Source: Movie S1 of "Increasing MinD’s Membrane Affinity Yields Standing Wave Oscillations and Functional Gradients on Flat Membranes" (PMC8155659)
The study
The authors reconstitute the E. coli Min system without cells, using purified MinD, MinE and ATP on a flat supported lipid bilayer (DOPC/DOPG 70:30) under still buffer. They change MinD's C-terminal membrane targeting sequence, an amphipathic helix, and ask how this affects the protein patterns on the membrane.

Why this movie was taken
It shows the mutant MinD Ins3, which has three extra amino acids (AKI, about one more helix turn) in that sequence, at 250 nM with MinE-His (1 µM in the matching figure). Single merged confocal view of the membrane: green is MinD (20% eGFP-MinD Ins3), red is MinE (10% labelled with Alexa 647). There are no cells; brighter colour means more labelled protein at the membrane. The printed clock runs from 00:00 to 10:00 min over 301 frames, so about 2 s per frame. The white scale bar is unlabelled; it is probably 50 µm, as in the paper's figures, but this is not stated for the movie.

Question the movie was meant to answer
How are the two proteins arranged on the membrane with this mutant, and does the arrangement change over time, and if so how?

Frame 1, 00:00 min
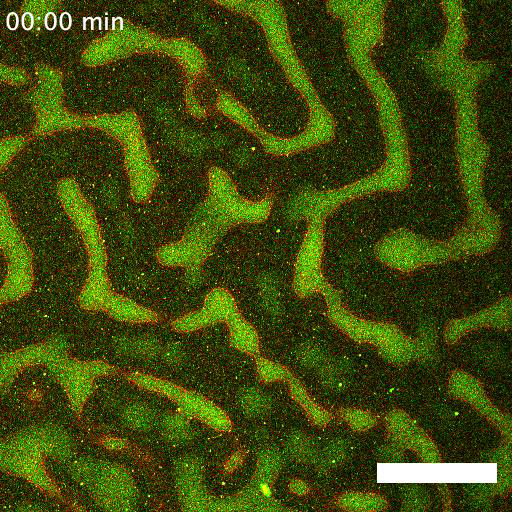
MinD is an ATPase that, when bound to ATP, dimerizes and inserts its C-terminal amphipathic helices into the bilayer, where it helps recruit more MinD from solution. It also recruits MinE, which stimulates ATP hydrolysis and so releases MinD; the freed MinD must exchange ADP for ATP before rebinding. In cells this cycle carries MinD from pole to pole, and on flat bilayers wild-type proteins typically form travelling waves. Ins3 lengthens the anchoring helix by about a turn, which probably makes MinD hold the membrane more tightly, so the experiment tests whether attachment and MinE-driven release still balance into a moving pattern.

The membrane is already strongly patterned. MinD fills branched, winding bands separated by MinD-poor membrane. MinE sits throughout these bands, well above the level outside, but peaks in a thin rim along their borders, often on both sides, where MinD is already falling away. That placement suggests that MinE removes MinD first at the edges, while the interior stays MinD-rich even though MinE is bound there too. Faint, diffuse MinD patches with less MinE and no clear rim lie between the bands and may be new binding sites, whereas a few small islands with a strong MinE rim may be domains nearly stripped of MinD. Regions thus seem to be at different stages of the cycle, but one frame cannot show whether the borders move.

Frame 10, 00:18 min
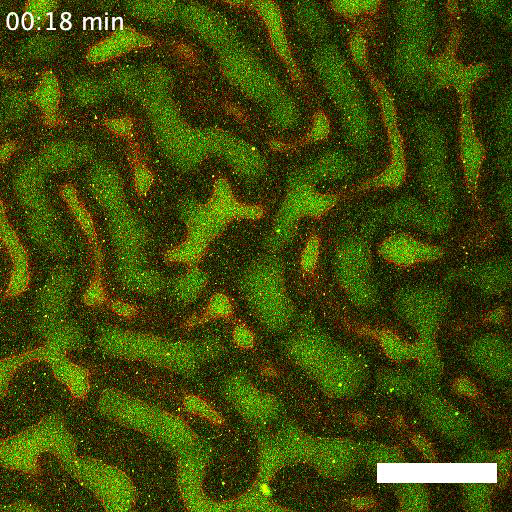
MinD is moving from the old bands into the gaps between them, so membrane that was nearly empty 18 s ago is now being occupied. The old bands erode inward from their MinE-rich borders, often from both sides. Their thin necks vanish first, breaking them into islands that shrink while their cores stay MinD-rich, and where MinD is lost a faint MinE-rich trace remains. MinE is therefore probably driving release mainly at the edges, then lingering long enough to hinder MinD's return.

The faint patches have brightened and widened into broad domains without a clear MinE rim, confirming that they were new binding sites. They rise in mid-gap, away from the MinE borders, where MinD-ATP from solution probably binds and recruits more MinD. This looks more like alternation in place than travelling waves, in which one edge would advance as the other retreats. Regions are not synchronized: the central branched domain has shrunk only modestly.

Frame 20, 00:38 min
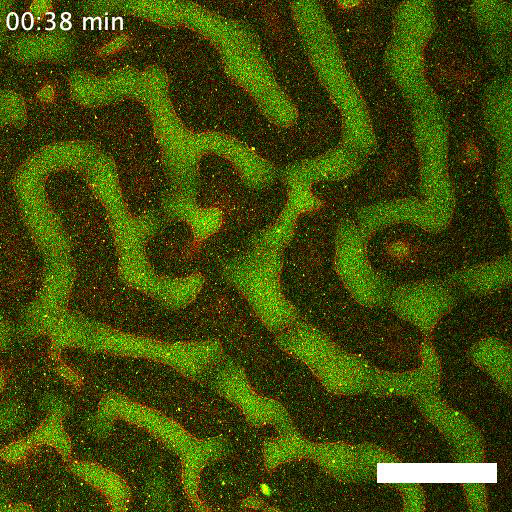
MinD has largely completed the handover: the domains that rose in the former gaps have brightened, extended and joined end to end into long winding bands, while most old islands have vanished. MinD probably spreads this way because membrane-bound MinD recruits more from solution, filling the weakly occupied stretches between neighbouring domains. The new bands stop short of the last old remnants; one curves around a shrinking, MinE-rich island but stays separated by MinD-poor membrane, as expected if lingering MinE blocks rebinding there.

The exchange is not a perfect inversion. Near the centre, an old MinD patch persists as a junction within a new band, and the once large branched domain has dwindled to a stub touching new MinD.

MinE is now gathering as thin rims along many new bands. At the lower left, where the bands were already further along, they have narrowed, so MinE-driven release is probably starting again there.

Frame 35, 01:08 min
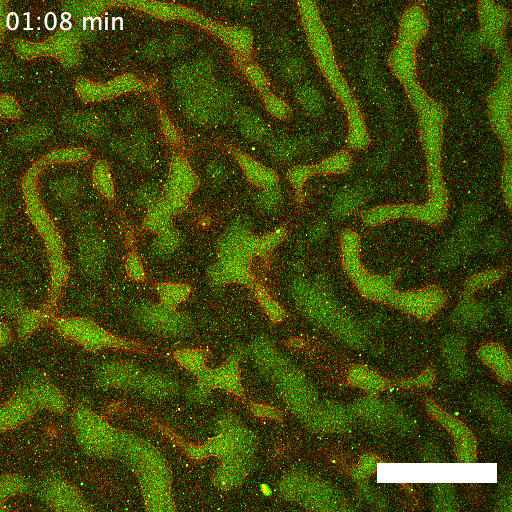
MinD has begun a second handover, so the pattern is oscillating. MinE rims strengthened along the new bands, which first narrowed and then, from about 00:58, broke at their thinnest stretches into MinD-rich islands joined by MinE-rich traces. A narrow band probably fails first because MinE attacks it from both edges. MinD is meanwhile rebinding in the gaps as diffuse, rimless domains, presumably as released MinD recharges with ATP and MinE's inhibition fades there. The pocket that held one of the last MinE-rich islands is still empty, consistent with a recovery delay.

The lower region leads: its gaps already hold broad new bands, while long bands at the upper right are only thinning. Each patch of membrane therefore keeps its own timing.

Most membrane alternates in place, but not all of it: some domains, such as the forked one at lower centre, spread from a diffuse, MinE-poor side while their MinE-rimmed tail erodes, so they shift locally like short wave segments.

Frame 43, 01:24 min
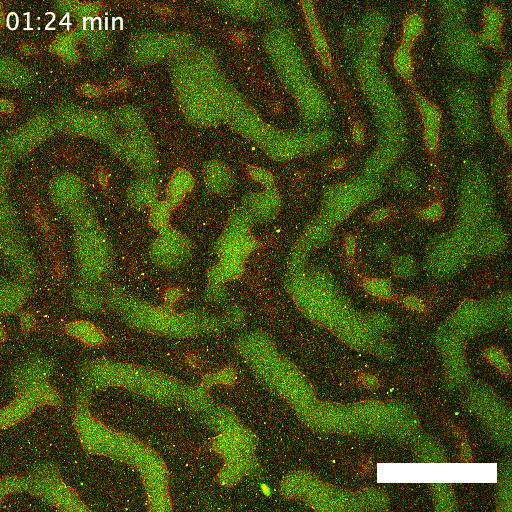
MinD has carried the second handover into the upper right, completing it across most of the membrane. Faint domains in the gaps brightened and fused within about 10 s, and one long band now runs between two older bands that were intact at 01:08. Such speed fits cooperative recruitment, with bound MinD drawing in more from solution. The older bands thinned between their MinE rims and broke into shrinking islands; the remaining MinE-rich haze is still largely free of MinD.

The pocket that was still empty at 01:08 is now regaining MinD as small, separate spots, which supports delayed recovery rather than permanent loss of binding.

Some MinD-rich domains bridge both phases: the central one lost its MinE-rimmed arms but kept its core and joined new MinD above it, another local shift.

At the lower left, a band that was broad at 01:08 is already narrowing and gaining MinE rims, so that region still leads. The midpoints of the two handovers, near 00:18 and 01:12, lie about 54 s apart, suggesting a full local cycle of nearly 2 min.

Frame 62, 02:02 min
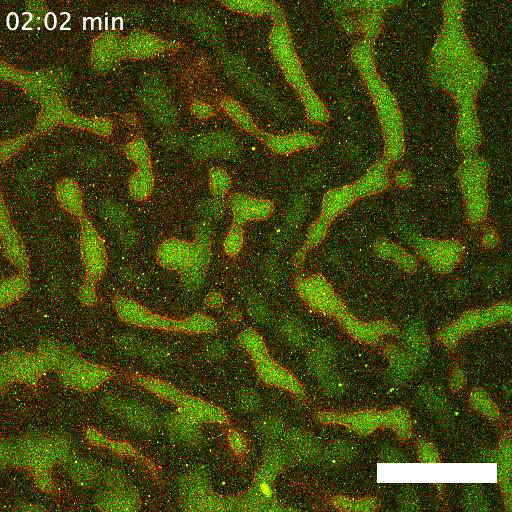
MinD has entered a third handover, about a minute after the second, so the oscillation is holding its pace. MinE first cleared the last old islands, and its haze in the gaps faded by about 01:44. Only some 10 s later did faint, rimless MinD domains rise across many gaps, an order that supports lingering MinE as a block to rebinding. Meanwhile MinE rims sharpened around the bands, which narrowed and are now breaking into islands.

MinE does not act only from the edges. The broad upper-left domain was filled until about 01:44, when a MinE-rich hole opened inside it and grew until the domain split, leaving MinE haze. MinE probably accumulated there locally until release outran MinD recruitment. The smaller hole in the arched band to its left began differently: MinD closed around a spot it had not filled since about 01:20, and the MinE-lined gap then widened and cut the band.

The lower region still leads, with broad new domains, while the long upper-right bands are thinned but mostly continuous. The once-empty pocket now holds a short MinD domain, so binding there recovered.

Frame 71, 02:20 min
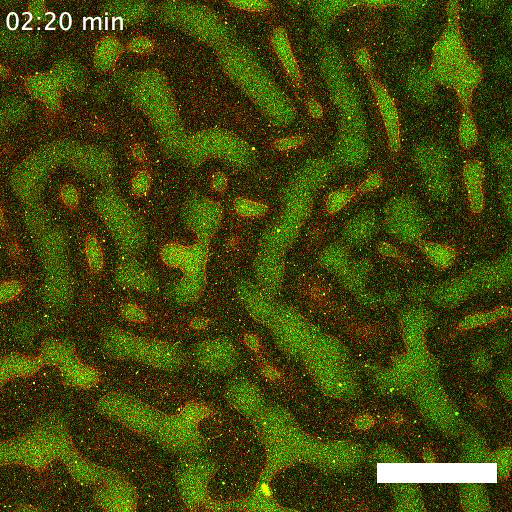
MinD has now handed over most of the membrane for the third time. The faint mid-gap domains brightened together and fused end to end by about 02:14, making long, mostly rimless bands that run between the old ones. Old and new bands coexisted for several seconds, so MinD need not clear from one region before it binds next door. MinD released by MinE probably helps feed this growth once recharged with ATP.

The old band right of centre shows how a domain ends. MinE first narrowed it from its rim, but from about 02:12 MinE spread through the remaining core as MinD faded, leaving only MinE haze by 02:20. Release probably outruns recruitment once no protected interior is left. The broad upper-right domain still holds a MinD-rich core while its tail has broken up, and the central domain again persists by joining new MinD.

This handover's midpoint, near 02:12, falls a minute after the second's, so the full local cycle is about 2 min.

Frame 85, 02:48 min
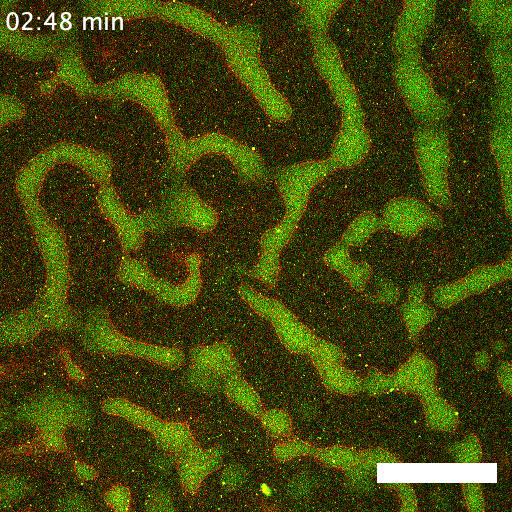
MinD is now between handovers: the old islands are gone and most of its bound pool sits in the newer bands, which MinE is starting to attack. MinE cleared most remnants by about 02:38, including the broad upper-right domain, where MinE-rich gaps opened inside the MinD as its outer parts broke up, so it too was attacked from within. The MinE left behind then faded, and most gaps now hold little of either protein. Their continued emptiness fits a recovery delay, although MinD still held in the bands may also limit rebinding.

Meanwhile MinE rims sharpened around the new bands, which narrowed and, at lower centre, pinched into beads. MinE freed from the old islands probably supplies these rims.

The central domain, which had persisted so far, was cut in two at its neck. Its lower half joined the neighbouring band as a hook with a MinE-rich tip, while diffuse MinD spread from the upper half toward the left.

The lower region leads again: faint MinD domains are rising there, beginning a fourth handover.

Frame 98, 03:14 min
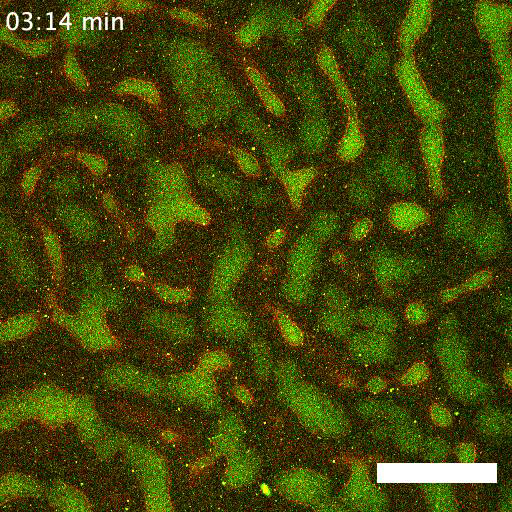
MinD is midway through a fourth handover, and it began rebinding before it had left the old bands. From about 02:52, faint, rimless MinD domains rose in gaps at lower centre while the neighbouring bands were thinning but mostly continuous. That supports local recovery from MinE, and weakens my suggestion that MinD held in the bands limits rebinding; dissolved MinD-ATP probably supplies this first growth.

MinE-rimmed bands then broke at their necks, mostly between 02:56 and 03:06. At lower centre, one fragment eroded from its thin tail toward its broad head, and a small round island faded into MinE haze. The new domains lengthened along the gaps but kept a MinD-poor margin from these remnants. Several separate patches rose in the wide gap right of centre, so binding restarts at multiple sites.

The upper half of the severed central domain survived by recruiting MinD into a broad, branched patch. The lower left already has joined bands, while the upper-right bands lag. The midpoint, near 03:10, again comes about a minute after the previous one, so the exchange is on pace.

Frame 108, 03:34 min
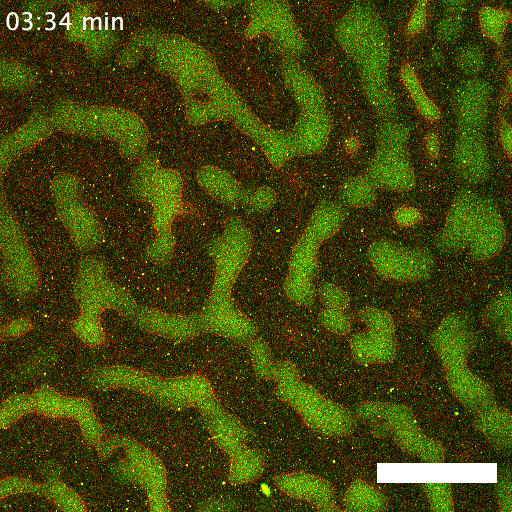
MinD has now handed over most of the membrane for the fourth time, as MinE cleared nearly all the old islands while the mid-gap domains brightened and fused. One new band, by about 03:28, curves around MinE haze left by vanished islands, so MinD again fills the gaps but avoids freshly cleared membrane.

The triangular old domain at upper centre shows both halves of the cycle at once: its MinE-rimmed tip faded to haze by about 03:28, while its other side merged into new MinD. The central domain lost its right arm along a MinE-rich edge. The upper-right bands still lag, persisting as shrinking, MinE-rimmed pieces beside new domains. At lower left MinE already rims the narrowing bands.

A small MinE-lined hole has opened in the broad upper band, at almost the same place as the hole that split the broad domain there at 01:48. MinD filled that spot only weakly as the band formed, so the site, or the way new domains meet there, probably favours early loss.

The pace is unchanged, with the last four handovers spaced about a minute apart.

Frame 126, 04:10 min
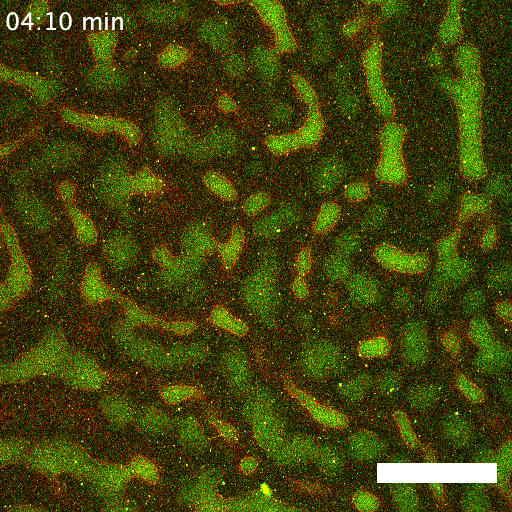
MinD is midway through a fifth handover, and this time it restarts as many separate, rounded patches. MinE cleared the last upper-right remnants by about 03:52 and tightened its rims around the bands, which narrowed and mostly broke at their necks from 03:52 onward. As they broke, faint, rimless MinD patches rose across the gaps, especially at lower right, where many are still unjoined. MinD probably nucleates wherever MinE has faded, and the fragmented old bands leave scattered rather than continuous free gaps.

Below one thinning central-left band, MinD rose as an arc following its curve, with a MinD-poor margin along most of its length but a link at the left end. The broad upper-left domain was cut where its hole had opened, leaving islands and a J-shaped piece.

The lower left again leads with broad, joined domains, while the upper-right bands stay long. New MinD has appeared at roughly one-minute intervals over the last three handovers (about 01:54, 02:52 and 03:52), so the full cycle stays near 2 min.

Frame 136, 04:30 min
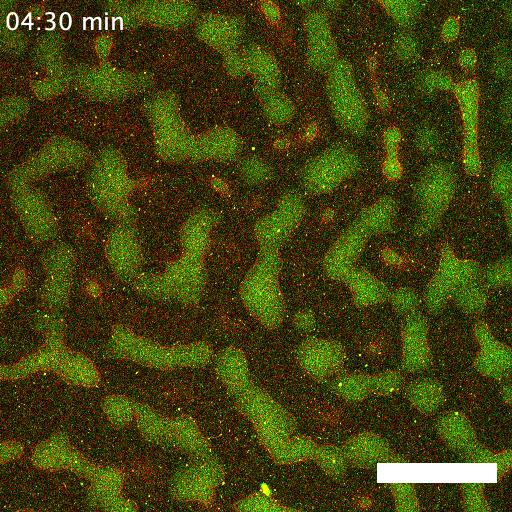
MinD has handed over most of the membrane for the fifth time, about a minute after the fourth, so the roughly 2 min cycle holds. The scattered patches brightened and mostly joined. Right of centre, several fused by about 04:24 into a bent band around a shrinking MinE-rimmed island, still separated from it by MinD-poor membrane. Some patches remain rounded and separate, so the new bands are in places shorter than before.

MinE eroded most old islands from their rims, and small ones became haze first, as expected if release works from the edge. The J-shaped piece narrowed, then split into two MinE-rich specks. The central domain again survived, growing as its MinE-rich side arms disappeared.

The gap between the two lagging upper-right bands was dark in both proteins at 04:10 and now holds faint MinD patches, with more MinD spreading into it from the shoulder of the right-hand band. The last MinE-rich remnant there had faded only around 03:54, so this wait is ordinary for this membrane and the region simply runs late. A dark interval after MinE has faded still implies a second slow step, perhaps MinD recharging or cooperative build-up from very low density.

At the lower left, MinE already rims the thinning forked domain.

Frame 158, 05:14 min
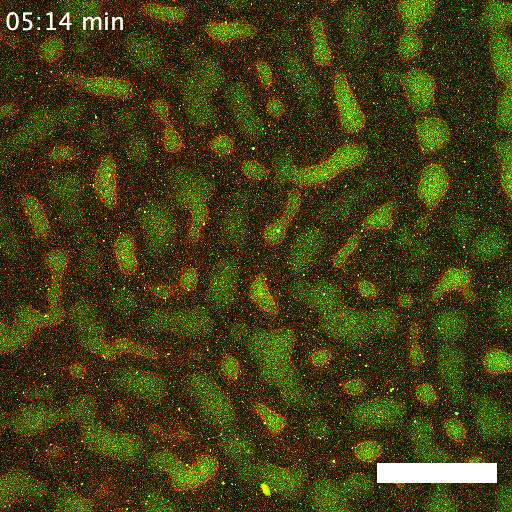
MinD is midway through a sixth handover. New faint, rimless domains first rose at the lower left around 04:52, a minute after the last onset, and had appeared across most gaps by 05:14, so the roughly 2 min cycle holds. MinE rims had tightened around the older bands, which narrowed and broke at their necks, mostly after 04:52, into short islands, while many new domains are still unjoined.

At the upper right, MinE cleared the two lagging bands, with the last speck gone by about 04:56. As they dissolved, the faint MinD between them brightened and became a column of linked domains, now pinching into beads. This fits MinD released nearby feeding the new growth, though a local delay could also explain it. The gaps beside this column remain nearly empty, so this region still lags.

The central domain was severed but not wholly lost. MinE reduced its lower part to shrinking, rimmed pieces, while from about 05:00 diffuse MinD spread from the tip of its right arm, so that arm is moving upward as its lower end erodes. In the broad bottom domain a MinE-lined hole widened as diffuse MinD curled around it; the upper side then dissolved, leaving a crescent with diffuse MinD at one end.

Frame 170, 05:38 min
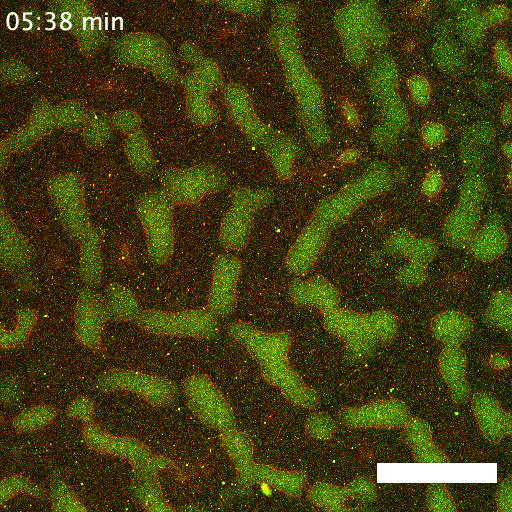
MinD has handed over most of the membrane for the sixth time, just over a minute after the fifth. MinE cleared most small islands, including the lower central remnants, by about 05:30, leaving diffuse haze while the new domains brightened and joined. The MinD that had spread upward from the central domain's right arm survived as a broad patch, after MinE removed the arm itself.

Right of centre, both halves of the cycle run side by side. The old curved band thinned between its MinE rims, broke in its narrow middle by about 05:34, and left a shrinking speck at one end, while its other end kept MinD by merging with a new patch. Just below, two diffuse patches fused by about 05:30 into a parallel band, separated by a MinD-poor margin, probably where MinE still prevents cooperative binding.

The upper-right beads still lag, but as they shrank, new MinD filled the gaps on both sides. That fits either released MinD feeding its neighbours or a delayed local clock. Lower bands are already narrowing and gaining MinE rims.

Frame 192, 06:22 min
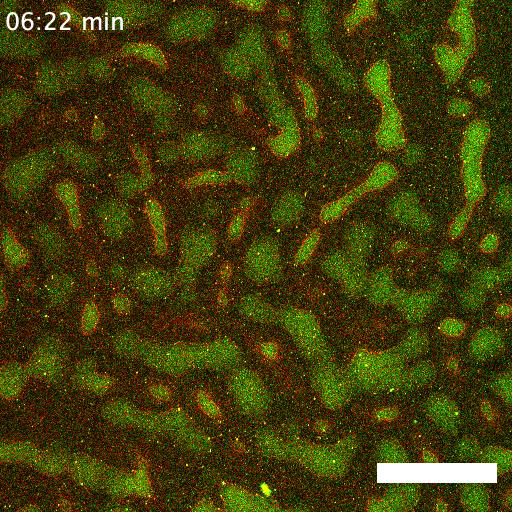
MinD is midway through a seventh handover. Faint, rimless domains appeared around 06:00, about 68 s after the last onset, so the full cycle is still slightly over 2 min. MinE first tightened its rims as the bands narrowed into separate rods. New MinD then rose between them, joining early into long bands in the lower half but remaining as scattered, rounded patches near the centre.

Right of centre, the T-shaped domain moved rather than simply alternating. Its MinE-rimmed arms broke up by 06:08 and faded to haze, while its diffuse, rimless foot spread and joined new MinD. Recruitment probably outpaces release wherever MinE is sparse.

The small C-shaped patch above it never became a band. MinE rimmed it, then reduced it to fragments and haze as new MinD curved around it, leaving a margin.

At the upper right, the dumbbell and its neighbouring band remain MinD-rich with a nearly empty gap between them, in which only a small MinD patch has begun to rise. The gap is low in both proteins, as other gaps are before they refill, so this region is again running late.

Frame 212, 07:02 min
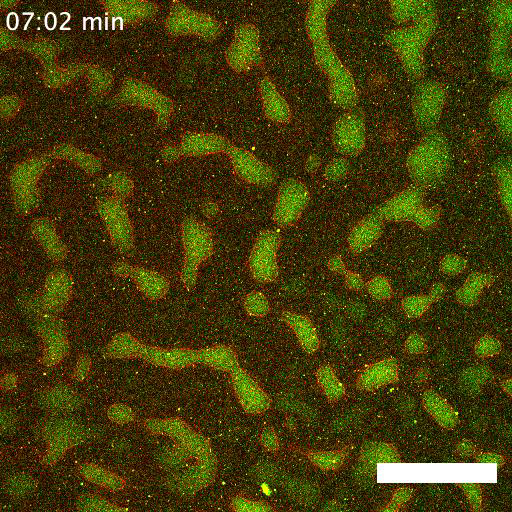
MinD has completed the seventh handover and is starting the eighth in the lower half. Most new domains had joined into bands by about 06:42, roughly 64 s after the sixth handover. MinE then tightened its rims. The zigzag and beaded bands at lower right broke at their necks by 07:02, and from about 06:48 faint, rimless MinD rose at the lower left, then in gaps at lower right, so the roughly 2 min cycle holds.

The upper right still lags. MinE cut the dumbbell at its neck by 06:36, eroded both halves and cleared the neighbouring rod by 07:02. The nearly empty gap between them filled from about 06:36, while both still held MinD, with rounded domains that brightened as they shrank. That fits released MinD feeding nearby growth, though a delayed local clock remains possible.

At lower left of centre, one band curled rather than alternating: diffuse MinD spread from its right end into the gap below, while its other edges kept MinE rims. Recruitment probably wins where MinE is sparse.

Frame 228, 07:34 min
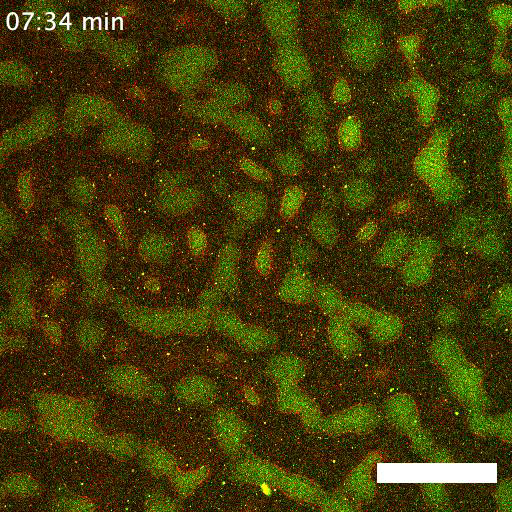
MinD has handed over most of the membrane for the eighth time, about a minute after the seventh, so the roughly 2 min cycle continues. At lower right, scattered patches fused between about 07:12 and 07:24 into a Y-shaped domain and long bands threading between the old islands. MinE cleared small round islands mostly by 07:28, but the larger rods lasted several seconds longer, the biggest fading to MinE haze by 07:34. That order fits release from the edge, since a smaller domain has less protected interior.

The curled band only partly survived. MinE replaced its arched side with haze by about 07:24, while its lower part joined new MinD spreading from the left.

At the upper right, MinE thinned and broke the long wavy band as MinD rose on both sides of it. The adjacent column still lags, narrowing at its necks while keeping its broad lower core. The upper part of the gap beside it, where the previous turn brought only weak MinD, is only now filling after a long wait with little MinE present. MinD supply or slow cooperative build-up may therefore also limit rebinding there.

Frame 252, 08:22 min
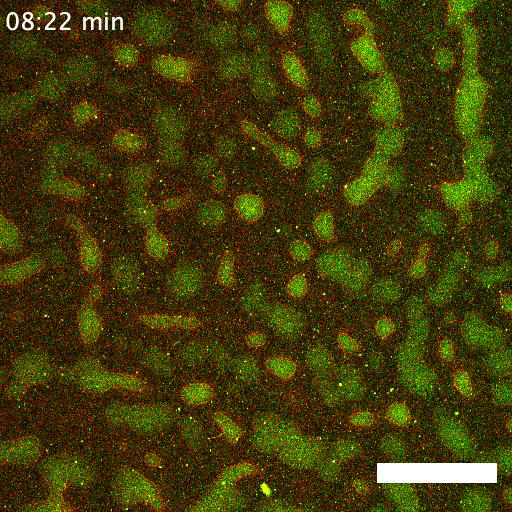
MinD is midway through a ninth handover. MinE cleared the last old islands by about 07:50 and tightened its rims. The Y-shaped domain was cut first, at its junction, where MinE had gathered by about 07:42 to 07:46, and other bands broke at their necks from about 07:58. Faint, rimless MinD became visible in the gaps around 08:06 to 08:14, roughly 70 s after the last onset, so the cycle still runs slightly over 2 min. At lower right, new patches have already merged into a column between shrinking, MinE-rimmed islands.

At the upper right, MinD rebuilt two long columns on either side of the old one. The nearly empty gap filled between 07:42 and 07:58 as the old column shrank, again consistent with released MinD feeding nearby growth or a delayed clock. The old column's broad core moved rather than vanishing: its MinE-rimmed arm eroded while its diffuse side spread into the new right-hand column. Recruitment probably wins where MinE is sparse, making this another short wave segment within the alternating pattern.

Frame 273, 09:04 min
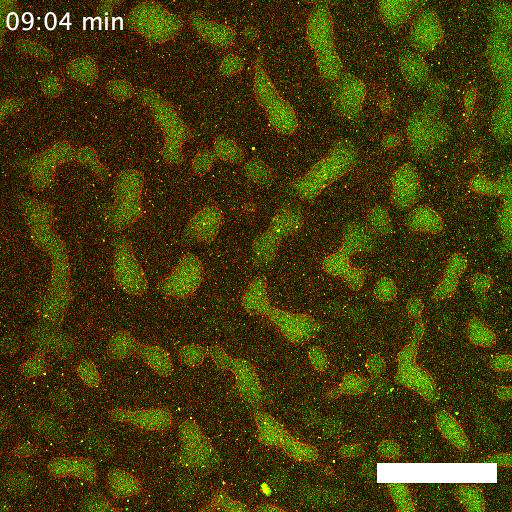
MinD has handed over most of the membrane for the ninth time, by about 08:44, about a minute after the eighth, and faint, rimless domains in the lower gaps at 09:04 begin a tenth. MinE cleared small old islands mostly by 08:36 to 08:44 and is again rimming the new domains. Many of these remain short rods or rounded patches, probably because separate nucleation sites become MinE-rimmed before they can fuse.

At the upper right, the handover proceeds largely by sideways spreading. The left column broke by 08:36, and each piece lost MinD from its MinE-rimmed side while diffuse MinD grew from another: the upper piece moved left, the middle one right into the gap. The lower piece's rimmed arm vanished by about 08:56, leaving its diffuse lobe as a separate domain. Direct contact with bound MinD therefore appears to seed some of this growth, so a purely local delayed clock is a less complete explanation here. The right column has meanwhile shrunk to a MinE-rich sliver and a short arm.

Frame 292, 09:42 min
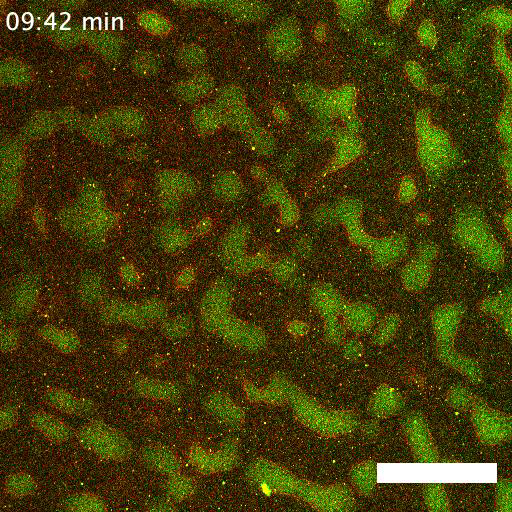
MinD has handed over most of the membrane for the tenth time, about a minute after the ninth, so the roughly 2 min cycle persists. At lower right, MinE cut the beaded tail from the boot-shaped domain by about 09:10, then narrowed its body to a rimmed rod by 09:30 and left only haze by 09:42. Meanwhile, separate faint patches around it brightened from about 09:10 and partly fused by 09:30 into a hooked band and a lobed cluster, keeping a MinD-poor margin from the dying domain. The left-central region lagged: its long band broke up mainly after 09:24, as diffuse MinD rose in the neighbouring gaps.

At the upper right, MinD again spread from surviving domains. The diagonal rod thinned to a MinE-edged tail while MinD extended from its other end toward the domain above, which spread leftward. Both modes therefore operate together: new patches in cleared gaps, and sideways growth where old MinD still lacks a strong MinE rim.

